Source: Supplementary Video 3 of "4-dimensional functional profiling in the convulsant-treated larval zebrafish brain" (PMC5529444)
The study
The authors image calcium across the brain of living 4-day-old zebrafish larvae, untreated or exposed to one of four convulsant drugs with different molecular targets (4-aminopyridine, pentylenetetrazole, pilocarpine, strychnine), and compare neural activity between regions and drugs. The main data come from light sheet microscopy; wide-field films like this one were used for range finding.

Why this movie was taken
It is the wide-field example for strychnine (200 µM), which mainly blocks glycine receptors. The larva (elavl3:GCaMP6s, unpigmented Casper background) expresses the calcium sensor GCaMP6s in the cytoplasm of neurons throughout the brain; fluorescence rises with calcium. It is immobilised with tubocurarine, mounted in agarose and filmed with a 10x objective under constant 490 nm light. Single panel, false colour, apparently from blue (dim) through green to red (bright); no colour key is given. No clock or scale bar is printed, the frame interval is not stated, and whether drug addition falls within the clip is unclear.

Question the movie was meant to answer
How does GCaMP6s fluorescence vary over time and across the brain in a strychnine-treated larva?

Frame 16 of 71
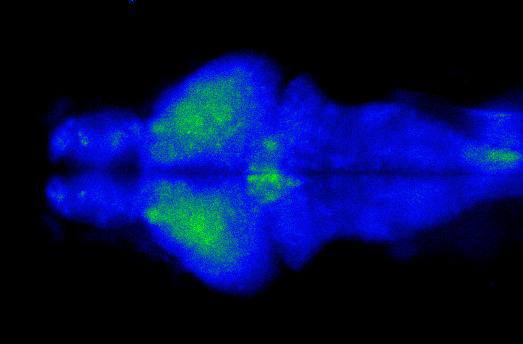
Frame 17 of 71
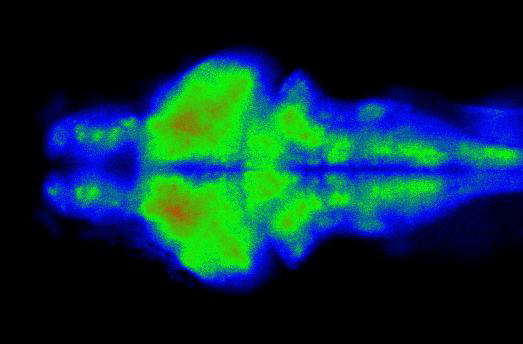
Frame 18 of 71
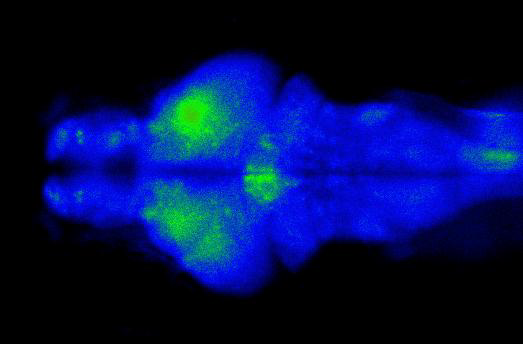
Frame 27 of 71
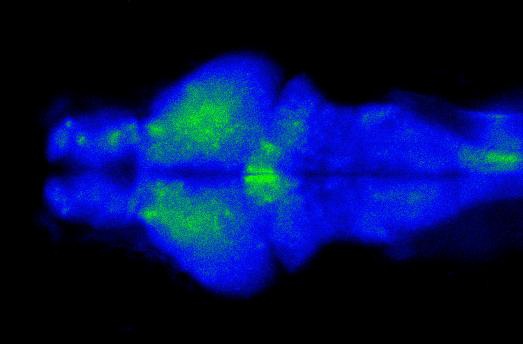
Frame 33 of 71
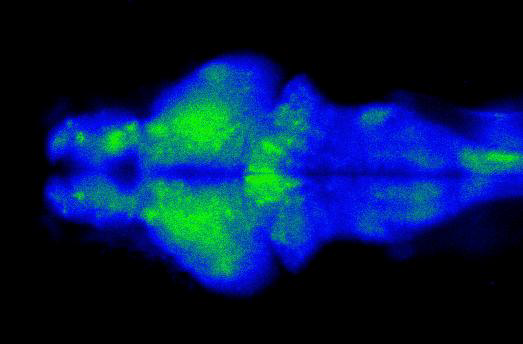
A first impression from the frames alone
Medial cerebellum latches: it steps up after brief wide discharges, and one half can switch on and off separately. The frames show the cluster brighter and denser just after the frame 17 discharge than just before it (16 versus 18-21), although the hindbrain has fallen back to near its earlier level. Its weak half stays patchy through frame 55, joins at the hindbrain event of frame 57, is strong at 59-61 after the hindbrain quietens, is weak at 63 and strong again at 65-71. Slow sensor decay cannot give a level that holds or regrows after the trigger. Larval Purkinje cells are known to have bistable firing in other work, so inference: a brief shared input may flip a persistent state, with each half holding its own state. A slow rise that merely happens to straddle the events is the main alternative, and the identity and depth of the cells are unknown (cerebellar cortex, valvula, or a deeper midline nucleus).

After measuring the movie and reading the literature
Midline cerebellum brightens slowly; no latch shown
In this one fish, a small patch of cerebellum brightens over the film along with the rest of the brain, and in 9 of 10 checks the change after a brief discharge was no bigger than at quiet moments, so a lasting switch is not shown.

The midline patch just behind the tectum does look brighter after the frame 17 discharge. Lower and upper halves gain 0.133 and 0.086 colour-index units. But upper lateral cerebellum, hindbrain and upper tectum gain 0.11 to 0.135, so that gain is not special to the patch.

A latch should leave a step at each discharge. In this one fish, 9 of 10 half-events (five discharges, two halves) are no larger than changes at event-free frames. The exception is the upper half after frame 57 (p=0.03), not shared by the lower half. Evidence on the other side: the upper half rises after all five discharges, and straight-line or quadratic fits for it improve with a late step. A smooth cubic does about as well without one, and the lower half prefers a plain quadratic. Residuals form one population and do not persist to the next frame.

The other wide-field films do not show a latch either. Of 14 half-events, 9 rise and 5 fall; only the two halves at PTZ frame 46 stand out, measured from a trough left by the previous discharge. The largest PTZ event is followed by a fall in both halves. A lopsided bright patch appears in all three films, including the untreated fish, so it needs no convulsant.

The upper half's dip at 63 and recovery at 65 are real and unshared by the lower half, but smaller dips come at 60 and 67 and it never switches off. Whether the halves are independent here depends on the method (r 0.06 to 0.52).

Supplementary Figure 4A probably plots this same recording: its images resemble this fish, and its length implies about one film frame per minute, with drug addition near frame 17, where the fish also jumps about 4 pixels. The mapping is imperfect: only three of five hindbrain events line up, and the figure's largest late spikes are missing from the film. If it holds, the film is too sparse to show a brief input flipping a lasting state.

What is seen is a gradual, shared brightening, strongest in an already active medial patch, and the paper's own projections show it without comment. What causes it, and which cells glow, is untested. Bistable firing is established in single larval Purkinje cells; this film does not extend that to half a cerebellum. Nothing is left as an established novelty. One lead remains: mild left-right opposition in the single untreated fish. Testing it needs full-rate, optically sectioned recordings from several larvae.

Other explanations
1) A bistable latch set by shared input, each half separately: about 0.05. For: U after 57 (1 of 10 half-events at p<0.05). Against: 9 of 10, no step in L at 57, unimodal residuals, falls after the largest PTZ and a large 4AP event. 2) Movement, tilt or focus change contributing to the frame 17 gain: about 0.3. For: lasting 2.6 px shift and gain in all regions. Against: no gross change in edge width. 3) Arousal or drug effect after addition: about 0.3 as contributor. For: bar timing. Against: the rise predates it. 4) Half-specific spontaneous fluctuation unrelated to discharges: about 0.5 for the U/L differences. For: dip at 63 absent in L; negative U-L correlation in the untreated fish (-0.31 to -0.35). Against: correlation 0.52 here by frame differences; one fish. Contributors are not mutually exclusive. Decisive tests that cannot be run here: full-rate raw data for this fish, several strychnine larvae, optical sectioning, cell-specific sensor or membrane recording.

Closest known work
Nearest: PMC5529444, the source (opened): 5-min projections of apparently the same fish show the cluster brightening; no half-by-half trace. PMC4584246 (opened, passages): Purkinje membrane bistability in awake larvae, with spontaneous switching and climbing-fibre-triggered bursts; same organism and region, but single cells recorded electrically, not a cerebellar half. PMC6424556 (opened, passages): PTZ and 4AP whole-brain calcium imaging with cerebellar events; no strychnine, and no latch in passages read. PMC9139036 (opened, passages): PTZ light-sheet, regional synchrony and high cerebellar peak prominence; no half-specific state in passages read. PMC6707163, PMC6124808, PMC6374073, PMC10174242: search result only. Left as new: nothing established; only the weak left/right lead under novel case.

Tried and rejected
Steps at events against event-free frames in all four wide-field movies (24 half-events: 18 rise, 3 at p<=0.05: strychnine U at 57, PTZ U and L at 46). Polynomial fits of order 1-3 with and without steps: some low-order fits favour a step in U; not robust to a cubic. Two-Gaussian test and lag-1 persistence. Registration in four windows and edge-width focus proxy. U-L correlation by three detrendings with hindbrain partialled out: my first report's claim that the halves vary independently under strychnine is withdrawn as method-dependent, and correlations under PTZ and 4AP drop to 0.57 and 0.69 when active frames are removed. Movie-to-figure timing: strychnine 3 of 5 hindbrain events match; 4AP final rise matches, spikes only partly. Sensitivity: the tests easily see the single-frame events; a latch below about 0.1 index units would be missed.

